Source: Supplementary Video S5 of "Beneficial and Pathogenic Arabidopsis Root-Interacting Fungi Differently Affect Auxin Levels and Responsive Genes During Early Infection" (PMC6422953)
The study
The authors expose roots of Arabidopsis thaliana seedlings to one of four root-interacting fungi (Piriformospora indica, Mortierella hyalina, Alternaria brassicicola or Verticillium dahliae), follow an auxin-responsive fluorescent reporter in the living root, and measure plant hormones.

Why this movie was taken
It is one of a set of five, a control without spores and one movie per fungus. Here the root tip of a 12-day-old seedling carrying DR5::EGFP-DR5v2::tdTomato received 2 µl of V. dahliae spore suspension (2 × 10^6 spores/ml). The seedling was held in low-melting agarose in a chamber of nutrient medium. Red is tdTomato driven by the auxin-responsive DR5v2 promoter, so it reports auxin response, not auxin itself; the EGFP channel is not shown. Single panel, light sheet microscope, 20x objective, one image stack every 30 min. The printed clock appears to be hours:minutes and runs from 0:00 to 6:00 in the usable frames, although the caption says a 17 h recording. No scale bar in the frames.

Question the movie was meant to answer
Does the auxin-reporter signal in the root change after V. dahliae spores are added, and if so, where and when?

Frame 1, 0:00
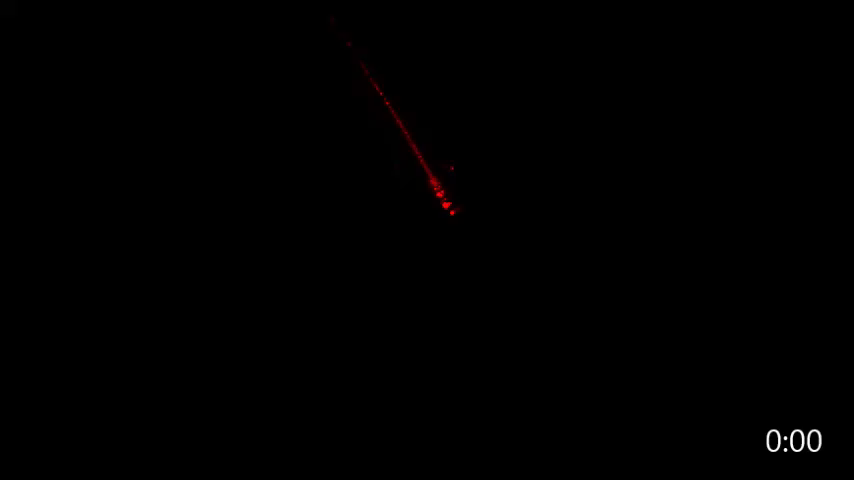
The growing tip of an Arabidopsis root is showing its resting pattern of auxin response, strongest at the apex and weaker along the central axis. In other work on Arabidopsis roots, PIN transporters carry auxin down the stele to the quiescent centre and columella, and part of it returns shootward through the lateral root cap and epidermis. In responding cells, auxin makes TIR1/AFB receptors trigger Aux/IAA breakdown, freeing ARF factors to activate promoters such as DR5v2. The tdTomato clusters at the tip probably mark columella and neighbouring stem-cell-niche cells, while the thin file running shootward probably marks developing vascular cells. The unlabelled tissues are invisible, so these assignments rest on position. One isolated spot beside the axis could be an outer root or root-cap cell, or debris.

Verticillium dahliae is a soil-borne fungus that enters roots and colonizes xylem. The experiment asks whether its spores alter this pattern, either by changing auxin supply, transport or signalling. The spores themselves are unlabelled, and this frame serves as the baseline, probably before much germination. Because tdTomato must be made and mature, and then persists, a rise will lag behind the auxin change, and a fall will lag even more.

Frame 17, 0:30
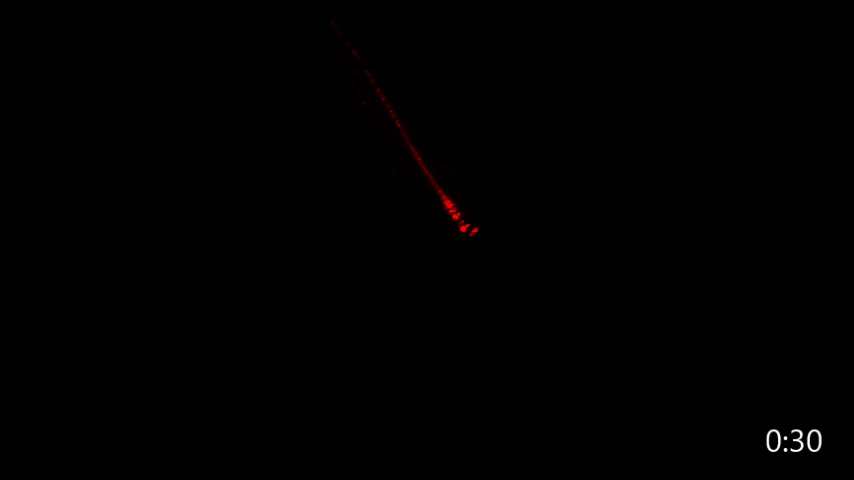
The root is still elongating, with no obvious growth arrest half an hour after the spores were added. The reporter-bearing apex has advanced along the root's own axis with its succession of cell clusters largely intact. In Arabidopsis roots, this advance comes from cells swelling lengthwise in the elongation zone, which pushes the meristem and cap forward. The auxin-response maximum therefore travels with the tip.

Within the tip, tdTomato looks brighter in the cluster where the vascular file meets the apex. The most distal signal, one bright spot with a dim neighbour before, is now a short row across the root, probably columella cells. New tdTomato takes roughly an hour to mature, so a spore-triggered rise is unlikely this early. A slight turn of the growing tip or a shift in depth is more plausible.

The isolated spot faded almost to nothing without moving forward with the tip, so it probably was not a meristem or attached cap cell; a shed cap cell or debris fits better.

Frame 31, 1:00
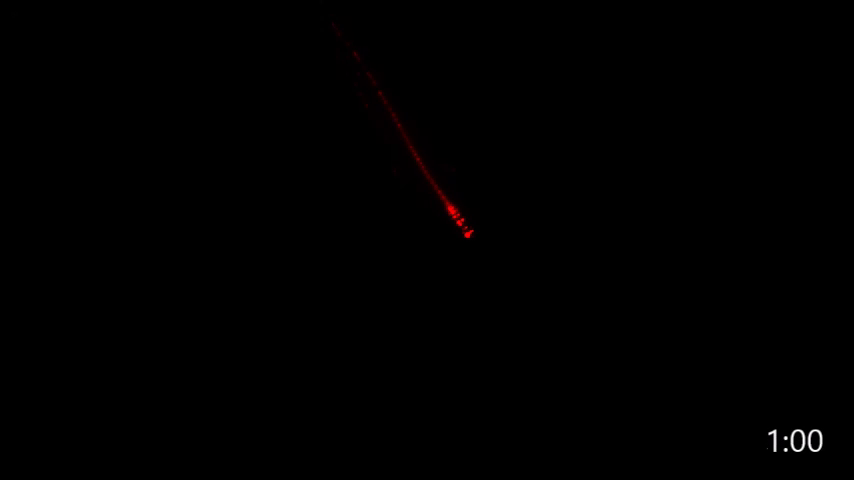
The root is still elongating, but far more slowly, and it has lost its most distal auxin-reporter signal. The tip clusters advanced together only about a sixth of a root width, roughly a quarter of the previous half hour's distance, while cells farther back shifted less, as expected if cells between them are still lengthening. In the spore-free control root the tip did not slow over this same interval, although single roots vary and handling could also slow growth.

The short row ahead of these clusters, probably outer columella, has disappeared without leaving a blurred remnant. Falling auxin response alone is too slow, because existing tdTomato would normally persist for hours after the promoter went quiet. In Arabidopsis, outer cap cells are released as an organized layer of attached cells (PMC7154840), which fits a row vanishing as a unit. Death with loss of protein is an alternative. Tilt out of the imaged volume is possible too, but the next cluster, only a few cells away, stays sharp.

Elsewhere, the apical clusters and central file keep much the same reporter pattern, giving no clear evidence of a *Verticillium* effect on auxin response at one hour. A single cap event cannot be tied to the spores.

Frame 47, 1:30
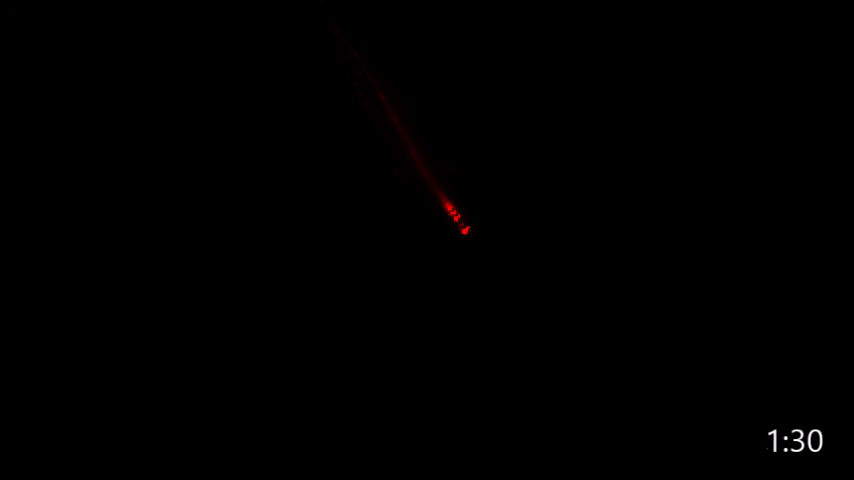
The root tip has reversed slightly, drawing back about an eighth of a root width, while cells farther back have stayed in place. The whole root therefore did not slip through the agarose; its distal part either shortened, as falling turgor would cause, or bent into depth. Cells cannot undo irreversible wall growth, but they can lose elastic stretch. Growth in depth could hide continued elongation.

The apical auxin-response maximum persists, with its clusters in the same order and still sharp. The vascular file behind it has changed much more: its beads, probably individual nuclei, have merged into a faint, broader streak. The peak has fallen by half or more, but the reporter summed across the root has fallen only by about a fifth, so most of the signal has spread sideways rather than disappeared. Lower auxin response would dim the beads without spreading them.

Defocus or greater scattering could spread the light, while stele cells losing membrane or nuclear integrity could spread the reporter itself. In dying Arabidopsis root-cap cells, nuclear tdTomato leaks through the cell once the nuclear envelope fails (PMC7615778). The spore-free control keeps a beaded file and does not draw back, which makes tissue damage worth considering, but nothing here reports viability, and the blur is not evidence that *Verticillium* suppressed auxin response.

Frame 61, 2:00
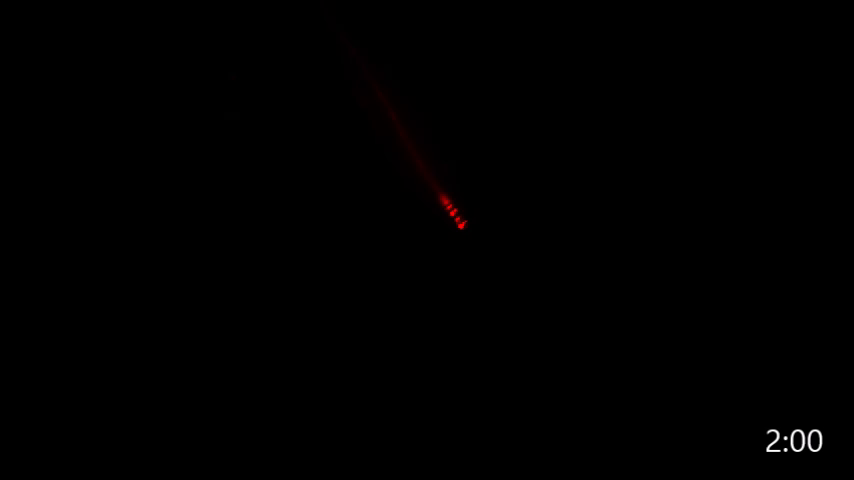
The root tip has drawn back further, by about a sixth of a root width, its largest backward step so far, carrying its apical auxin-response clusters as an intact group with nearly unchanged spacing. That rigid movement places any shortening or bending behind the tip cells rather than within them. In the spore-free control the tip has also slowed by this age of recording but keeps creeping forward, so slowing may belong to the mounting, whereas retreat is seen here.

Within the group, the weakly reporting cells just behind the most distal cluster have about doubled their tdTomato. They keep the same place relative to their neighbours, so these are probably the same cells, perhaps in or near the columella. Two hours is long enough for a new auxin response to begin producing mature reporter, but a slight roll could also bring them into view.

The most shootward cluster has softened and lost about a quarter of its core signal, so the blurring seen in the stele is now reaching the tip group. The vascular streak has broadened rather than simply faded, because the signal summed across the root is unchanged. The faint side cells that flanked it have also become indistinct. Loss of focus or scattering explains this, and so would leakage of reporter from failing cells. A local rise would need to persist to implicate *Verticillium*.

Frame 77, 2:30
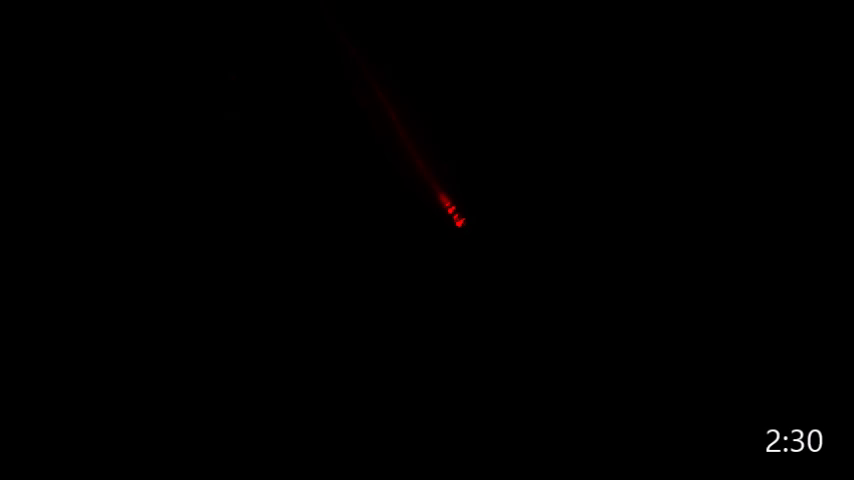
The root tip is still shifting slightly shootward, and its apical auxin-response maximum remains in place, with the same cells recognizable in the same order. The distal group and the one behind it have kept their spacing, so these tip cells have not measurably shrunk. The shootward cluster is now too blurred to serve as a landmark for shortening farther back.

The distal cells, probably columella, have kept the tdTomato gain seen at 2:00 and are about a tenth brighter, so that rise was not one-frame flicker. New auxin-driven reporter could be accumulating there. The shootward cluster has softened and dimmed again at the same time. Distal cells moving into better focus as shootward cells leave it could explain both changes. So could a modest distal rise alongside reporter leaking from failing cells farther back, which would make the two trends unrelated.

No spread of auxin response up the stele is visible, although video compression left most of that faint file unrefreshed, so it says little about this half hour. A *Verticillium* effect remains unproven.

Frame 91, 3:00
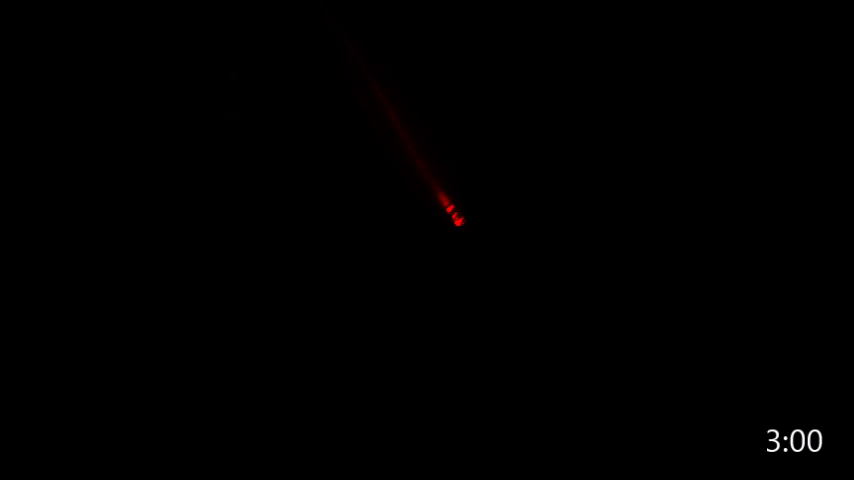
The root tip is still creeping shootward while its auxin-response maximum stays in place, with no sign that the response is spreading. The two sharpest groups, the distal one and the one behind it, moved together and kept their spacing, so the cells between them are not measurably shrinking. Whatever draws the tip back, bending or lost turgor, acts farther shootward.

The small group of cells just behind these has lost its distinct outline and now merges into the softened shootward cluster. Stable tdTomato should not lose its cellular pattern this way through lower auxin response. The blur that began in the stele is therefore advancing tipward, either because focus is being lost progressively or because nuclei are releasing their reporter one group after another.

The distal core, probably columella, has strengthened again, to about a fifth above its level at 2:00, and the cells just behind it have held theirs. The local gain has therefore lasted an hour in at least these cells. A slow rise in auxin response could do this, but a shift in depth could too, and some of the signal is saturated, so it does not yet implicate *Verticillium*. Video compression again leaves much of the faint vascular file unrefreshed, so its steadiness is not informative.

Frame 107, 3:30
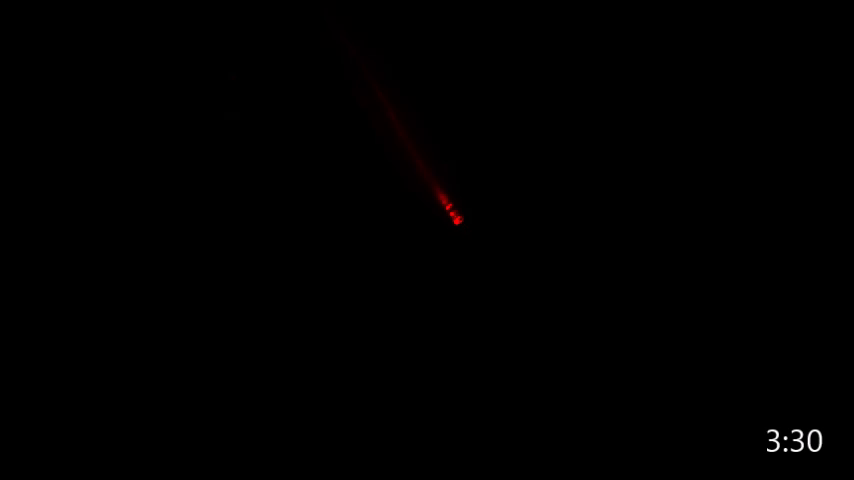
The root tip's auxin-response maximum persists without spreading, while the whole tip makes another small shootward shift. The distal group, probably columella, and the group behind it moved together and kept their spacing, so the tip cells themselves are still not shortening measurably. Bending or lost turgor farther back remains possible.

The clearest change lies between those groups. One cell on one flank has become a compact, bright tdTomato spot, probably a nucleus, while the signal beside it across the root has become fainter. Locally rising auxin response could brighten one cell, but stable reporter should not fade from its neighbour this quickly. A slight roll or depth shift, bringing one nucleus into view as another leaves, explains both; failure of the neighbour alone is also possible.

The group directly behind has become smaller and lost about a fifth of its signal, and the distal group has slipped back by about a tenth after its rise to 3:00. The gain in the distal group is therefore no longer building. The shootward cluster is blurred but no dimmer than at 3:00, and at 3.5 hours a sustained *Verticillium*-induced rise is still not evident.

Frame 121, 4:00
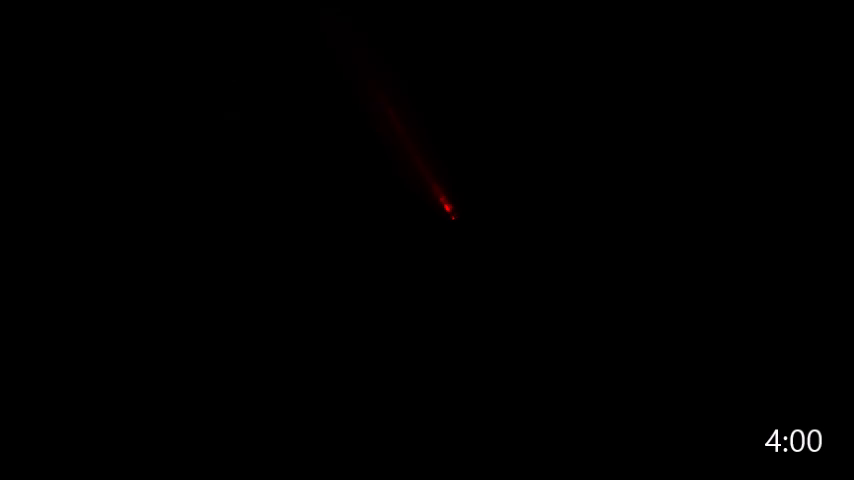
The root tip has abruptly lost about four fifths of the tdTomato in its large distal group, probably columella, leaving a small spot with a faint neighbour. The compact cell just behind is gone as well. The next group shootward stays almost exactly where it was at 3:30 and keeps its signal, though softer in outline, so it is the same group and the tissue behind the lost cells did not shift.

Lower auxin response could not clear stable tdTomato this completely in 30 minutes. A sudden roll or tilt explains the loss less easily than before, because the group behind neither moved nor faded and the remnant spot is sharp. Distal cells dying and losing their protein, or detaching as a cap layer, now fit at least as well. In Arabidopsis root-cap death, a vital cell becomes a corpse within minutes and is cleared over a few hours (PMC7615778), so death can act this quickly, although loss of the protein itself is usually slower.

Along the stele, the reporter has spread farther toward the flanks without falling in total. That again looks like blur or leakage rather than reduced expression. Unlabelled tissue hides which it is, so this loss is not evidence that *Verticillium* suppressed auxin response, nor proof that it killed these cells.

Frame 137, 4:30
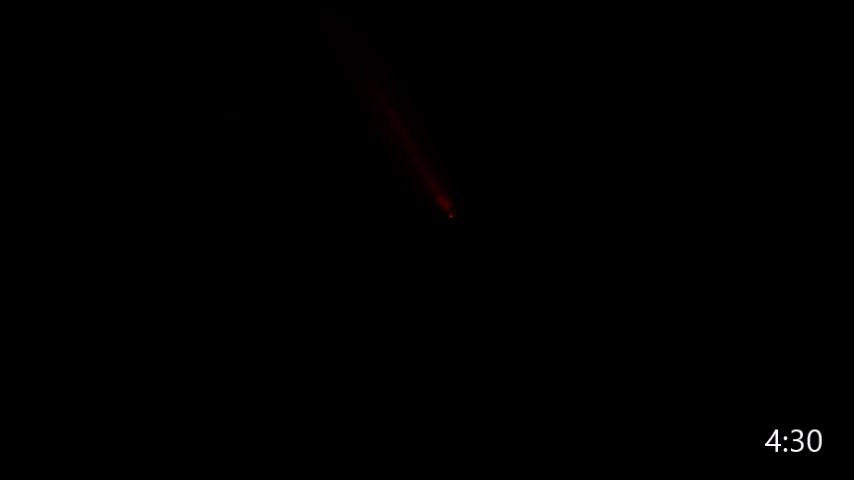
The root tip has now lost most of its visible auxin-response maximum, leaving one compact tdTomato-bearing cell or nucleus at the very apex. The group just behind it, intact at 4:00, has dissolved into a dim haze: its core has lost almost two thirds of its signal, while the wider area around it has lost about two fifths. Part of the reporter has therefore spread and part has gone. The apical spot and haze have again shifted slightly shootward, and no forward growth is visible.

Auxin signalling could switch off quickly, but stable tdTomato should not disappear with it in 30 minutes. Uniform bleaching fits poorly, because the apical spot beside this group keeps nearly all its brightness. Tilt would have to blur this group while leaving the spot a few cells away sharp. The distal group went first and this one next, so cells failing one group at a time and releasing their reporter is at least as good an explanation as movement out of focus. Without a viability marker or visible hyphae, neither death nor a *Verticillium* effect can be established. The faint vascular file was hardly refreshed by the video compression and cannot help here.

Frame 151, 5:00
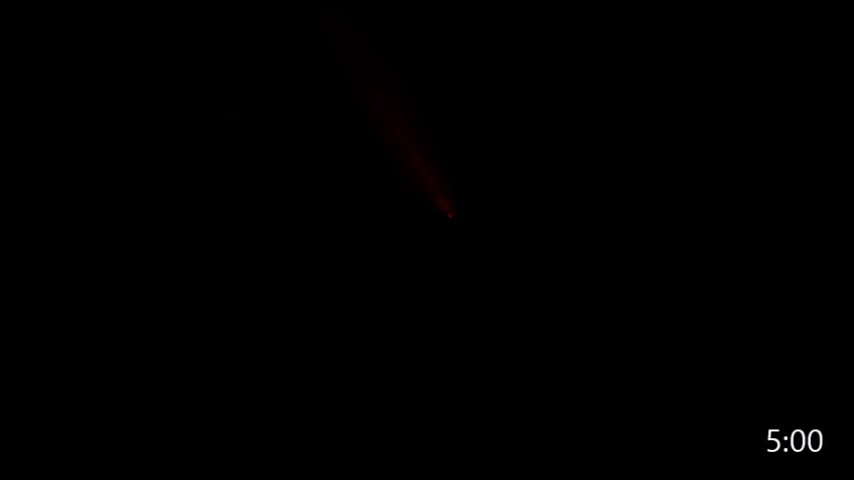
The root tip has almost stopped its shootward shift, but its visible auxin response is still weakening, now along the whole imaged axis. The single apical tdTomato-bearing cell or nucleus stays in nearly the same place with its faint neighbour, at about half its earlier peak brightness, and the haze just behind it has faded again.

The vascular file has become fainter and more diffuse, most of all far from the tip, where it now spans about half the width of the root. Summed across the root, its signal has fallen by only about a tenth, so spreading still accounts for most of the change along the axis. Defocus, greater scattering or leaked reporter could all broaden the file. Bleaching or slow reporter turnover could add to the shared dimming, but neither would broaden it.

The order of change does not describe a front advancing from the apex: the stele blurred first, then the shootward part of the tip group, and the most distal cells went later. If cells are dying, the damage is not simply moving up from the tip. No region gains signal, so a *Verticillium*-induced rise is not visible at five hours, and suppression of auxin response cannot be inferred from this fading.

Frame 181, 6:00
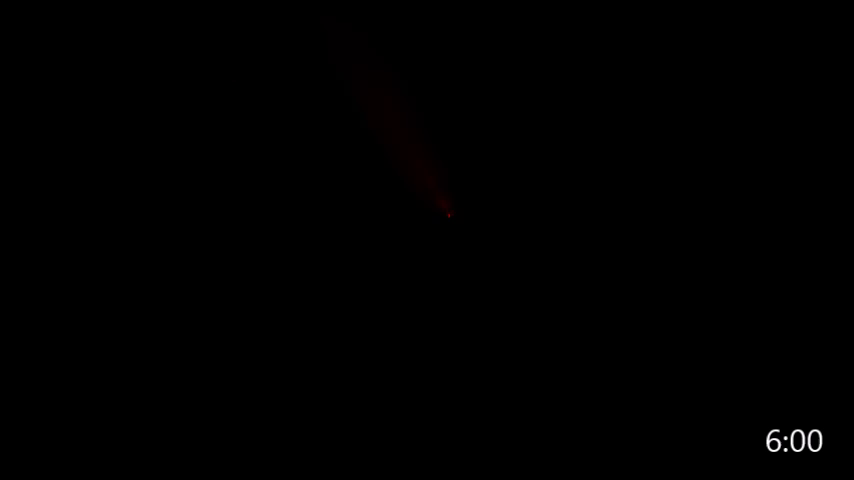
The root tip now keeps a distinct auxin-reporter signal only at its apex, while the vascular file behind it has lost its pattern. Over this hour the apical tdTomato spot and its faint neighbour moved by only a trace, so the tip is nearly stationary in view. The spot is brighter than at 5:00 and slightly longer, so its dimming then was not a lasting decline. That cell or nucleus still holds its reporter, which argues against uniform bleaching and suggests, without proving, that it is intact.

Farther back, the stele has lost its narrow central line, and the remaining signal fills most of the root's width while the root outline keeps its place and breadth. Lower auxin response or slow turnover could contribute over six hours, but neither explains the broadening. Loss of focus, more scattering or reporter and autofluorescence spread through damaged tissue could.

No *Verticillium*-induced rise has appeared by six hours. The spore-free control still shows sharp apical clusters and a beaded file at this time, with no fall in signal, so the collapse is not what this setup does to every root. Another root given *Alternaria* had already lost its pattern by 3:30. That favours harm by the pathogens, but with one root per treatment and no structural or viability marker, suppressed auxin response, cell damage and movement cannot be fully separated.

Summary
In Arabidopsis roots, PIN transporters carry auxin to the tip, where TIR1/AFB receptors trigger Aux/IAA breakdown and freed ARFs activate promoters such as DR5v2. At 0:00 this root showed the expected pattern: tdTomato strongest in apical clusters, probably columella and stem-cell-niche cells, and weaker along a beaded central file, probably stele. The tip advanced about 0.7 root widths by 0:30, only a quarter as far by 1:00, then drew back about 0.4 root widths by 3:30 and nearly stopped by 5:00. Cells farther back held still as the retreat began, so the distal root shortened or bent rather than the whole root slipping.

The stele file lost its beads by 1:30 and kept broadening, with much of its summed signal retained. The apical maximum persisted to 3:30, with a modest gain in distal cells from 2:00. By 4:00 the distal group had lost about four fifths of its signal while the group behind stayed put; by 4:30 that group had dissolved into haze. At 6:00 one apical cell or nucleus, with a faint neighbour, remained ahead of a dim band filling most of the root's width. Progressive cell damage with reporter leakage, and blur from movement or scattering, are the main candidates.

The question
The movie answers partly. The reporter signal does change after *V. dahliae* spores are added: it falls overall, to about a third by 6:00. The stele pattern blurs by 1:30, and the tip loses most of its signal between 3:30 and 4:30. The distal gain stayed local and did not last, and no sustained rise or shootward spread appeared. The recording continues to 17:00 without recovery; the apical spot slowly fades.

The other movies make handling alone an unlikely cause. The spore-free root also slowed, but later, did not retreat, and kept sharp clusters and a beaded file, with signal rising slightly by 6:00. The *P. indica* root's signal rose strongly. The *A. brassicicola* root lost its pattern even faster, between 2:30 and 3:30. Each is a single root, so this links the loss to the pathogens only provisionally.

The movie does not show that auxin response caused the fall. Stable tdTomato should not vanish in 30 minutes, and lower expression would not spread it across the root. In another study, *V. dahliae* covered Arabidopsis roots and penetrated their surface by 24 h without reaching the vasculature, and no cell disruption was seen (PMC5819561). Early vascular invasion is therefore unlikely, and rapid killing would be unexpected.

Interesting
1. The tip slowed before 1:00 and then retreated while cells behind it stayed put. Lost turgor would shorten the root; bending into depth would only seem to. I am confident of the retreat, not its cause. A membrane or brightfield channel with fixed beads and full depth stacks would separate these.

2. One apical cell or nucleus kept its tdTomato after its neighbours lost theirs at 4:00 and 4:30. Because the second group did not move as the first vanished, neighbours dying or detaching is plausible, with moderate to low confidence. A viability dye and labelled *V. dahliae* would test it.

3. The stele reporter spread until it filled most of the root, losing only about a quarter of its sum between 1:00 and 6:00. Nuclear tdTomato leaks through dying root-cap cells (PMC7615778), but scattering, defocus and autofluorescence could mimic this. A constitutive nuclear marker in the same cells would show whether nuclei stay intact and whether DR5v2 signal falls relative to it.

